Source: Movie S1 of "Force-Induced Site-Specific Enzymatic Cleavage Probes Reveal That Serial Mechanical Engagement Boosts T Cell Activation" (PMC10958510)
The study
The authors build DNA hairpin probes, anchored to glass and carrying an antigen, that unfold when a T cell receptor pulls on them and can then be locked by a short DNA strand and cut by the enzyme AseI. They use them to test how the duration of force affects early signalling in OT-1 T cells.

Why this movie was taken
It belongs to the checks on surfaces made with very little probe (5 pM in the incubation instead of 200 nM), intended to reach single-molecule density. It appears to show a probe-coated surface, probably without cells; this is not stated. Bright points should be fluorescent label on probes; the dye (Cy3B is used on the antigen strand elsewhere) and microscope mode are not stated for this movie. Single greyscale panel, axes apparently in pixels (about 512 × 512), frame counter at top right, 1 to 49. Red, purple and light-blue boxes mark three fixed positions, presumably selected spots. Frame interval and physical scale not given.

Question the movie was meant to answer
How are the fluorescent spots distributed on the surface, and how does the intensity of individual spots behave over time?

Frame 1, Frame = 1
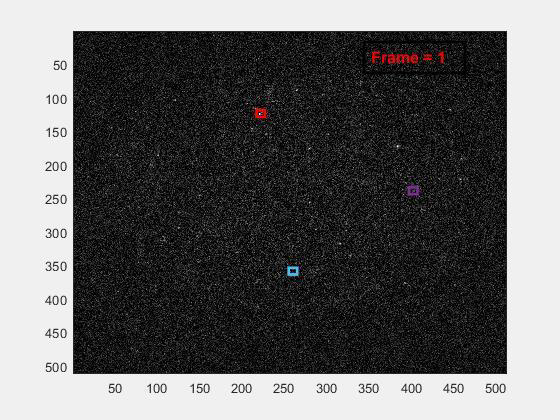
The system is a molecular force sensor made of DNA hairpins anchored to glass, each carrying an antigen for the OT-1 T cell receptor. When a receptor binds the antigen and pulls hard enough, the hairpin unfolds. A short DNA strand can then lock it open, and AseI can later cut it to end the tension. No cell is recognisable here, so nothing is evidently pulling, and this movie probes the bare surface: are the probes far enough apart to be seen one by one, and how does each dye behave under illumination?

Cutting the probe from 200 nM to 5 pM should leave isolated molecules, and the frame fits that, with a sparse, irregular scatter of tiny points barely above the noise. They differ in brightness. A few stand out, including the one in one of the boxes, while the other two boxes hold little or no clear signal. Brighter points may carry more than one dye or sit in stronger illumination; dark positions may be empty, or hold a dye in a dark state or a quenched probe, if these hairpins carry a quencher.

One frame cannot count dyes. A single fluorophore should hold a steady level, perhaps blink, and then bleach in one abrupt step, whereas a cluster should fade in several steps.

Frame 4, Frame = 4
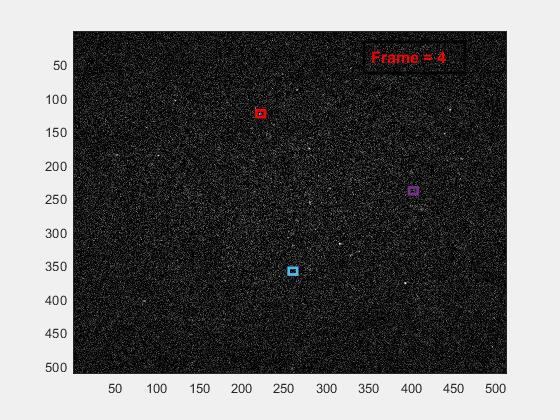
The probes stay where they were anchored, and their dyes behave as separate light sources. Several points recur at the same positions through all four frames, including the one in the uppermost box, as expected for DNA tethered to glass rather than molecules drifting in solution. The rightmost box also holds an emitter in every frame, weaker and clearest in frame 3, so its changes look like intensity noise on a dye that stays on.

One of the brightest points in frame 1, above the rightmost box, loses nearly all its light by frame 2 and does not recover by frame 4. Loss within one frame while other points remain fits a single dye bleaching. A long dark state, a probe detaching or a molecule that touched the glass only briefly would look the same over so few frames.

A point farther above and to the right of the rightmost box does the reverse: absent or near noise in frames 1 and 2, it is clear in 3 and 4. A dye leaving a dark state or a newly landed labelled strand could explain that, and hairpin opening need not be invoked. Another, low on the right side, is visible from frame 1 and brightest in 4. The lowest box remains without clear signal.

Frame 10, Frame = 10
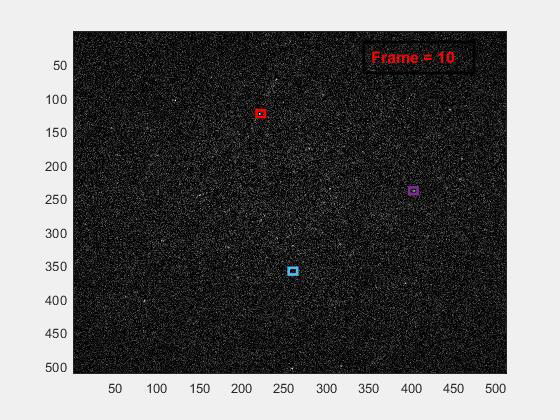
A few emitters go dark one at a time while most stay lit, as expected if each holds one or very few dyes. The clearest is near the centre of the field, below the level of the rightmost box: it emits in every frame through 9 and is at background in 10. That clean single drop is what one dye bleaching would give, although one dark frame cannot yet exclude a blink or detachment. The emitter that appeared in frame 3 above and to the right of the rightmost box also stops after 9, so it shone for only seven frames. One above and to the right of the uppermost box was lost by 5.

Other emitters vary in brightness without going out. The low-right point falls back after its peak in frame 4 but remains visible, as do the one between the rightmost and lowest boxes and the one below and to the right of the uppermost box, both dimmer by 8 to 10 than in 5. Photon noise accounts for part of this, so a dim frame alone is not evidence of bleaching.

The probe in the uppermost box emits throughout with no downward trend. The rightmost box is weak in 6 and 7 and bright in 8 and 10, above background each time. The lowest box still shows no clear emitter.

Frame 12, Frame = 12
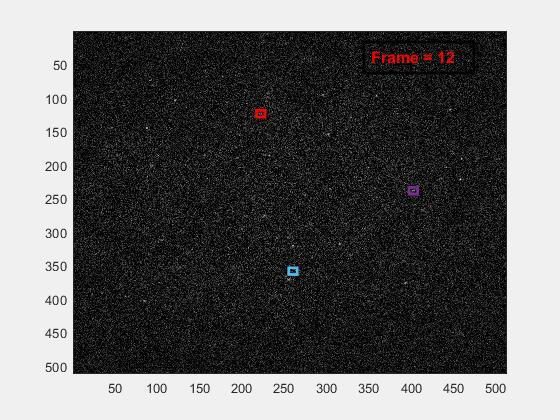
The emitter in the uppermost box is losing its light, but not in a single clean step. It is bright through frame 10, keeps roughly 60% of its signal in 11, and has a third to a half left in 12. A lone dye bleaching should fall straight to background. A fall spread over two frames instead suggests two dyes going out in turn, or one dye whose brightness happened to dip; two noisy frames cannot decide. The rightmost box shows no matching collapse, so the change belongs to this probe rather than to illumination or focus.

The emitter near the centre of the field stays dark after its loss at 10, which makes bleaching or detachment likelier there. Another, above and to the left of the lowest box, is clear in 10 and at background in both 11 and 12.

Light also appears: a point below the uppermost box, absent before, is bright in 11 and 12, through either a dye leaving a dark state or a labelled strand landing. The probe above and to the right of the lowest box fluctuates around its usual level. The lowest box still shows no clear emitter.

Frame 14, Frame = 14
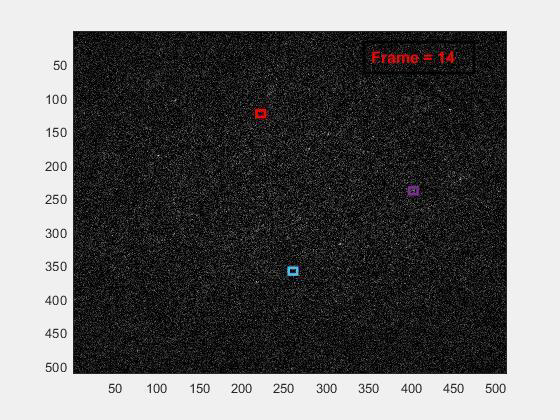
The emitter in the uppermost box goes dark. What remained in frame 12 is gone in 13 and still absent in 14, completing a decline that began in 11. Bleaching is the simplest cause, probably of more than one dye if the intermediate level was real, but two dark frames leave a dark state or detachment possible.

A second loss accompanies it at the upper right. Of two emitters above and to the right of the rightmost box, the farther one is clear in 12, weak in 13 and at background in 14, while the nearer one stays on. Neighbours parting in this way fit separate dyes.

The emitter to the right of the uppermost box flares to become one of the brightest on the surface in 13, then returns in 14 to about its earlier level. It was visible before and afterwards, so a resident emitter briefly gained light; a strand touching the glass is not needed to explain it.

The rightmost box and the probe above and to the right of the lowest box hold their usual signals. The point that appeared below the uppermost box in 11 is at background by 14. The lowest box still shows no clear emitter.

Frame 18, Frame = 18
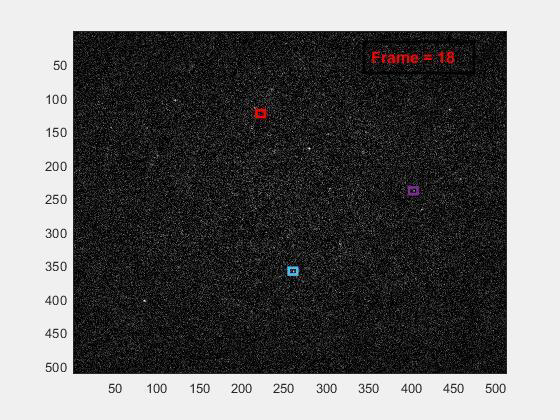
An emitter switches on inside the lowest box, dark until now. It lights up in frame 16 and is still on in 18, its signal rising in one step from background. A dye leaving a long dark state or a labelled strand landing on the glass would both do this. No cell is evident to open a hairpin.

Two resident emitters brighten in the same frame. The one below and to the right of the uppermost box, visible since frame 1, gains roughly half again in brightness at 16 and holds it through 18. The lower-left emitter, fainter earlier, rises at 16 and is brightest in 18. A second dye at the same site, a change in dye brightness or local illumination could explain such steps up from a level that was not zero.

The probe above and to the right of the lowest box stays on, brighter in 17 than in 18. To its left and higher, a weak emitter present since the start falls to background in 18, a possible bleaching step. The rightmost box dips in 16 but stays above background and is clear again in 17 and 18. The uppermost box stays dark, further favouring bleaching or detachment.

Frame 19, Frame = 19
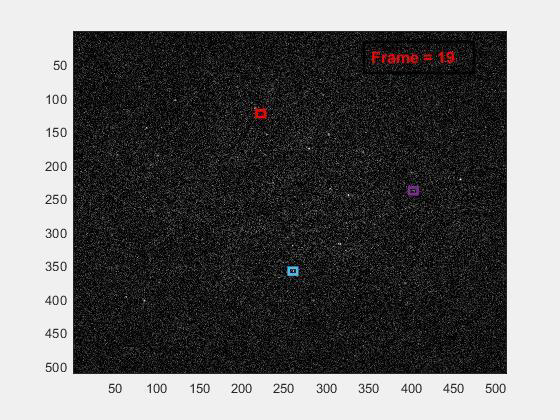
One emitter flashes on while several resident ones merely brighten. The point to the left of the rightmost box goes from little or nothing in frame 18 to among the brightest on the surface in 19. A dye leaving a dark state or a labelled strand touching down would look the same in one frame.

The emitter above and to the right of the rightmost box and the one to the right of the uppermost box also gain light, but both were already visible in earlier frames. Their rise is a fluctuation of emitters that stay on, not an arrival.

The lowest box holds its signal for a fourth frame, at about the level seen since 16. Lasting that long at one position rules out single-frame noise and means a real emitter there. The probe above and to the right of that box is steady from 18 to 19. The emitter below and to the right of the uppermost box and the lower-left one both dim without vanishing, so neither shows a bleaching step. The uppermost box stays dark.

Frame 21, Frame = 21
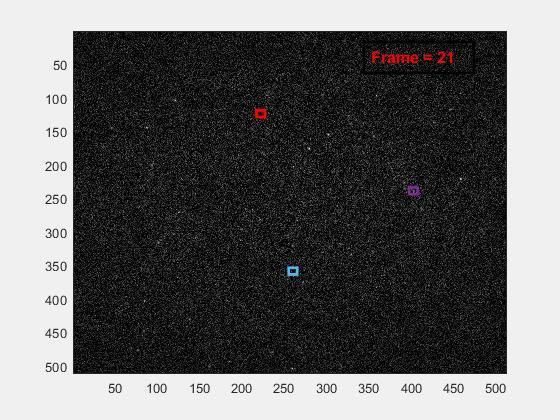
Some dyes emit for only a frame or a few while others last, so the surface holds short-lived and persistent emitters side by side. The point to the left of the rightmost box, among the brightest in frame 19, drops to a trace in 20 and is gone in 21. A burst that short could be a labelled strand touching the glass and leaving, or a tethered dye that left a dark state and then blinked off or bleached.

The lowest box also goes dark. Its emitter, on at a similar level from 16 to 19, is weaker in 20 and at background in 21. A visit of four to five frames suits either a transiently bound strand or a dye that bleached soon after switching on.

The probe above and to the right of that box keeps emitting and only dims in 21. The emitters below and to the right of the uppermost box and above and to the right of the rightmost box stay bright, and the rightmost box keeps its signal. Neighbours staying lit argue against a general loss of illumination or focus. The uppermost box stays dark.

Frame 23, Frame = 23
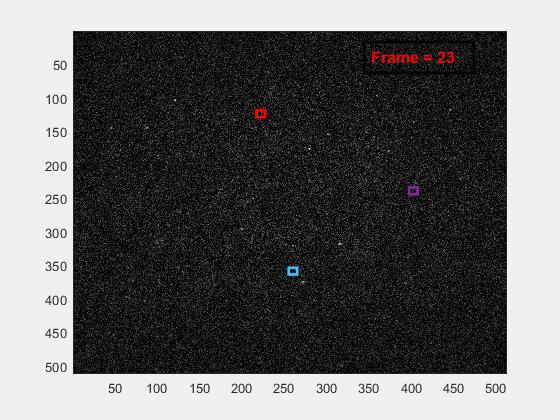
The rightmost box goes dark for the first time. Its emitter has been above background in every frame so far, including 22, and falls to background level in 23. A brief dark state of the dye would do this, and so would bleaching or detachment; one frame cannot separate them, and a chance dip of a noisy signal is also possible.

A new emitter turns on above and slightly to the left of the same box. Nothing was evident there through 21, but a point is clear in 22 and 23. That could be a dye leaving a long dark state or a labelled strand arriving, and it appears while its neighbour dims, so the two change independently.

The probe above and to the right of the lowest box is bright again in 22 and 23 after dimming in 21; it had not gone out, so this is a fluctuation of a lit emitter rather than a recovery from darkness. The emitter above and to the right of the rightmost box is weaker in 23 but still there. The one below and to the right of the uppermost box persists. The uppermost and lowest boxes stay dark.

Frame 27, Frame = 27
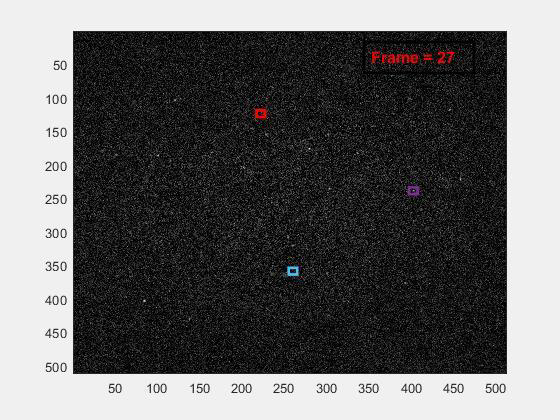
The probe above and to the right of the lowest box goes dark, in the cleanest loss so far. It has emitted in every frame from the first through 24, dimmer in the last, and is at background in 25, 26 and 27. Long steady emission ending within a frame, with no return, is what one dye bleaching would give; detachment would look the same, and three dark frames cannot quite exclude a long dark state. A weaker emitter above and to its left is also at background from 25, so two sites were lost almost together, perhaps by chance.

The dye in the rightmost box does the opposite. Dark in 23, it is back in 24, at full strength by 25 and strong through 27. Its darkness was therefore temporary, as expected for a tethered dye that blinks, although noise could have deepened a single-frame dip.

The lower-left emitter, moderate through 26, brightens sharply in 27. A weak emitter on the far left, on since about frame 12, falls to background in the same frame. The emitter below and to the right of the uppermost box stays bright. Neither the uppermost nor the lowest box shows a recovery.

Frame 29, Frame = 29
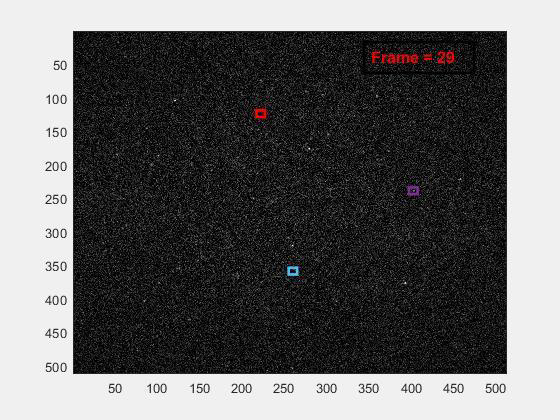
Resident emitters change brightness in different directions in the same steps, as independent dyes should. The lower-left emitter falls back from its frame 27 peak to its usual level in 28 and 29. To the right of the lowest box, the point that peaked in frame 4 and has stayed visible since rises again, bright in 28 and 29. Neither started from or reached darkness, so these are fluctuations of lit emitters, by a change in dye output or by noise, rather than new arrivals.

Just below the uppermost box, a point that has come and gone near the detection limit is bright in 28 and weaker in 29. It was also bright in 25, so a resident, strongly fluctuating emitter fits better than noise.

The dye in the rightmost box is bright in 28 and weaker in 29 but well above background, so it has not bleached. The probe above and to the right of the lowest box remains dark for a fifth frame, strengthening the case for bleaching or detachment. The emitter below and to the right of the uppermost box stays bright. The uppermost and lowest boxes show no recovery.

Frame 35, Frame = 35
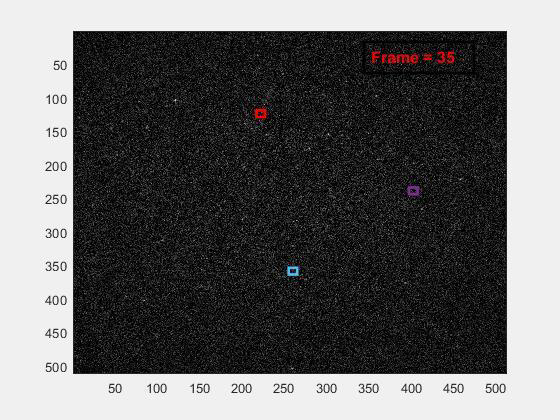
The dye in the rightmost box goes out in one step. It emits strongly through frame 29, with only the brief dip at 23, and from 30 through 35 its signal stays at background. A steady level, one abrupt drop and six dark frames are what a single dye bleaching would give. In similar DNA tension probes carrying Cy3B, single-step bleaching was used to show that spots were single molecules (PMC11345772). Detachment or a very long dark state would look the same here.

Nearby emitters do not share the loss. The point just above that box, faint and intermittent earlier, is clear from 30 and brightest in 33 and 34. The one above and to the right of it stays bright through 34. The emitter below and to the right of the uppermost box remains on throughout, slightly dimmer in 35 but far above background, and its upper right neighbour, also lit since the start, peaks in 31.

On the far left, the weak emitter lost at 27 is seen again from 34, which suggests a dark state or a new strand at the same site. The emitter to the right of the lowest box is weak in 32 and 33 and recovers by 34. The uppermost and lowest boxes show no recovery.

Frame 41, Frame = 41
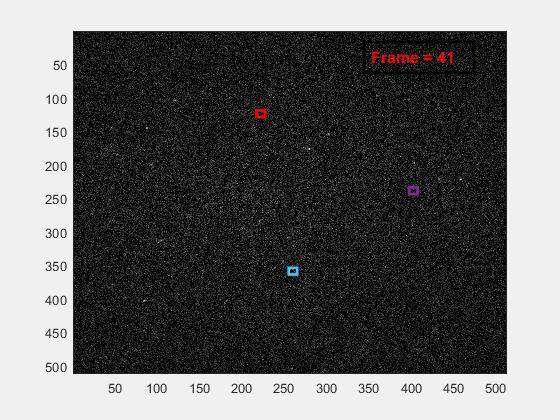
The surface now carries a stable set of long-lived emitters, and losses have become few and weak. The emitter below and to the right of the uppermost box has never gone dark and stays bright through 41. Its upper right neighbour, the point above and to the right of the rightmost box and the one to the left of the uppermost box are likewise lit in every frame of this interval. Dyes that outlast their neighbours by this much could be better protected from bleaching, could sit on spots holding several dyes, or could be fluorescent contaminants on the glass.

A weak emitter well above the rightmost box fades through 39 and 40 and is at background in 41, possibly another bleaching. A far-left emitter, level with a point between the upper two boxes, is bright through 39 and falls to background in 41; one frame cannot tell a blink from a loss.

The point just above the rightmost box stays on. The one above the lowest box brightens in 38 and 39 and returns to a moderate level by 40 without vanishing. The rightmost box remains dark for a twelfth frame, further favouring bleaching or detachment, and the other two boxes show no recovery.

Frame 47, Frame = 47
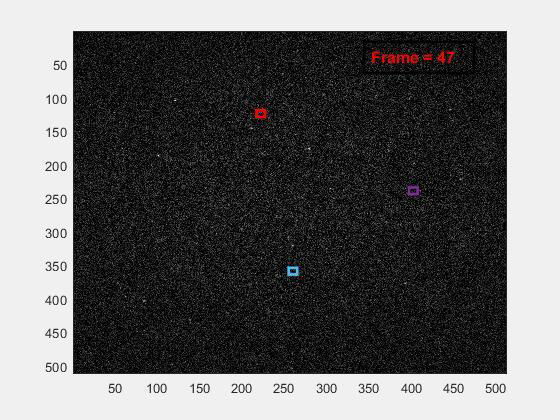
A far-left emitter comes back from a short dark spell. At background in frames 41 and 42, it is faint in 43, clear again in 44 and brightest in 47. Two dark frames between long bright stretches at one position favour a resident dye that entered a dark state and left it; loss of one strand and binding of another at the same spot is possible but less likely. Higher on the same side, a second emitter that was bright in 41 drops to background in 42 and shows only a weak signal by 46 and 47. That may be a partial loss, as if one of two dyes had gone.

The site above the lowest box stays lit throughout, varying between moderate and bright. The persistent emitter below and to the right of the uppermost box stays on. Its upper right neighbour peaks in 43 and is weaker by 47 but still visible, so the two vary independently with no shared loss of light or focus.

The emitter above and to the right of the rightmost box remains on, dimming slightly by 47. No box shows a recovery; bleaching or detachment is now likeliest for both the uppermost and the rightmost.

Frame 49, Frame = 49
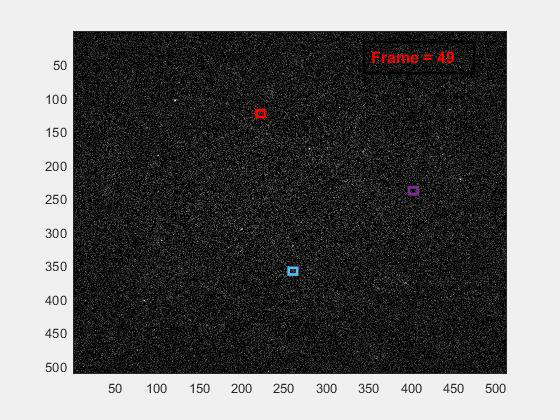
The surface ends the movie with most of its emitters still lit, and their average brightness has not declined. Summing frames to lift the points out of the noise shows 67 sites; 46 are detectable in all four quarters of the movie. They vary from frame to frame, as in these last two, but rarely reach background. The emitter to the left of the uppermost box reaches its brightest in 49, and those below and to the right of it and above and to the right of the rightmost box stay bright. The far-left one that recovered around 44 is dimmer than in 47 but still on.

A smaller group has gone out abruptly, and no box regains a signal. The rightmost box has been dark for 20 frames and the uppermost for 37, long enough to make bleaching or detachment the likely cause in both.

The sites do not drift, and their spacing is close to that of a random scatter, so the sparse, fixed points fit isolated probes. The two populations leave single-molecule density open: sites that drop in one step behave like single dyes, whereas those that never go out could hold several dyes, an unusually stable one or a contaminant.

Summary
DNA hairpin probes report T cell receptor pulling by unfolding. No cell is evident here, so the movie probably shows bare, sparsely coated glass, with dyes changing independently of receptor force. Averaging frames brings out 67 scattered, fixed sites, as expected for tethered DNA. Most (46) are detectable in all four quarters of the movie, with no fall in mean brightness; much of their frame-to-frame change is noise or fluctuation of a lit emitter rather than true blinking. Others go out abruptly: one near the centre after frame 9, the one above and to the right of the lowest box after 24, and the rightmost box's after 29, following a one-frame dip at 23. The uppermost box's emitter falls over frames 11 and 12 to background by 13. The lowest box lights up only from 16 to 19, fading in 20. Nearby sites stay lit through these losses, and the background is nearly constant, so a shared loss of illumination or focus does not explain them.

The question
The movie answers this partly. Spots are sparse and fixed in place, and their mean spacing (about 30 pixels) is close to that of a random scatter (about 32), with fewer found toward the dimmer edges. Individual spots fall into groups: most stay on (below and to the right of the uppermost box, frames 1–49), some drop once and do not return (rightmost box, 29–30), and a few are transient (left of the rightmost box, 19; lowest box, 16–20). The rightmost box is the best boxed candidate for one-step bleaching, the behaviour used to validate single molecules in similar Cy3B probes (PMC11345772). The uppermost box's two-frame decline suggests two dyes or a noisy single one. Single-molecule density is supported for the sites that drop in one step, but not shown for those that never go out.

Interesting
1. Most emitters do not bleach while others nearby do. The persistent ones have the same optical spread as the rest, so they are not isolated camera pixels; they may hold several dyes, be unusually stable, or be contaminants on the glass. I am confident of the two groups and unsure of the cause. Test with probe-free glass, longer illumination and step counting.

2. True returns from darkness are few: the rightmost box (dark only in 23), a far-left site (41–42), and a weak far-left site (27–33). Dark states are probable; repeated strand binding or, if a quencher is present, spontaneous hairpin opening is less certain. Confidence is moderate. Test by changing laser power or oxygen scavenging, washing away free strands, and using locked hairpins.

3. Light also appears late, in the lowest box (16) and above and slightly to the left of the rightmost box (from 22). Dyes may leave long dark states, or labelled strands may arrive. Confidence is high for the pattern and low for the cause. Test by counting new spots on washed surfaces and surfaces without probe.

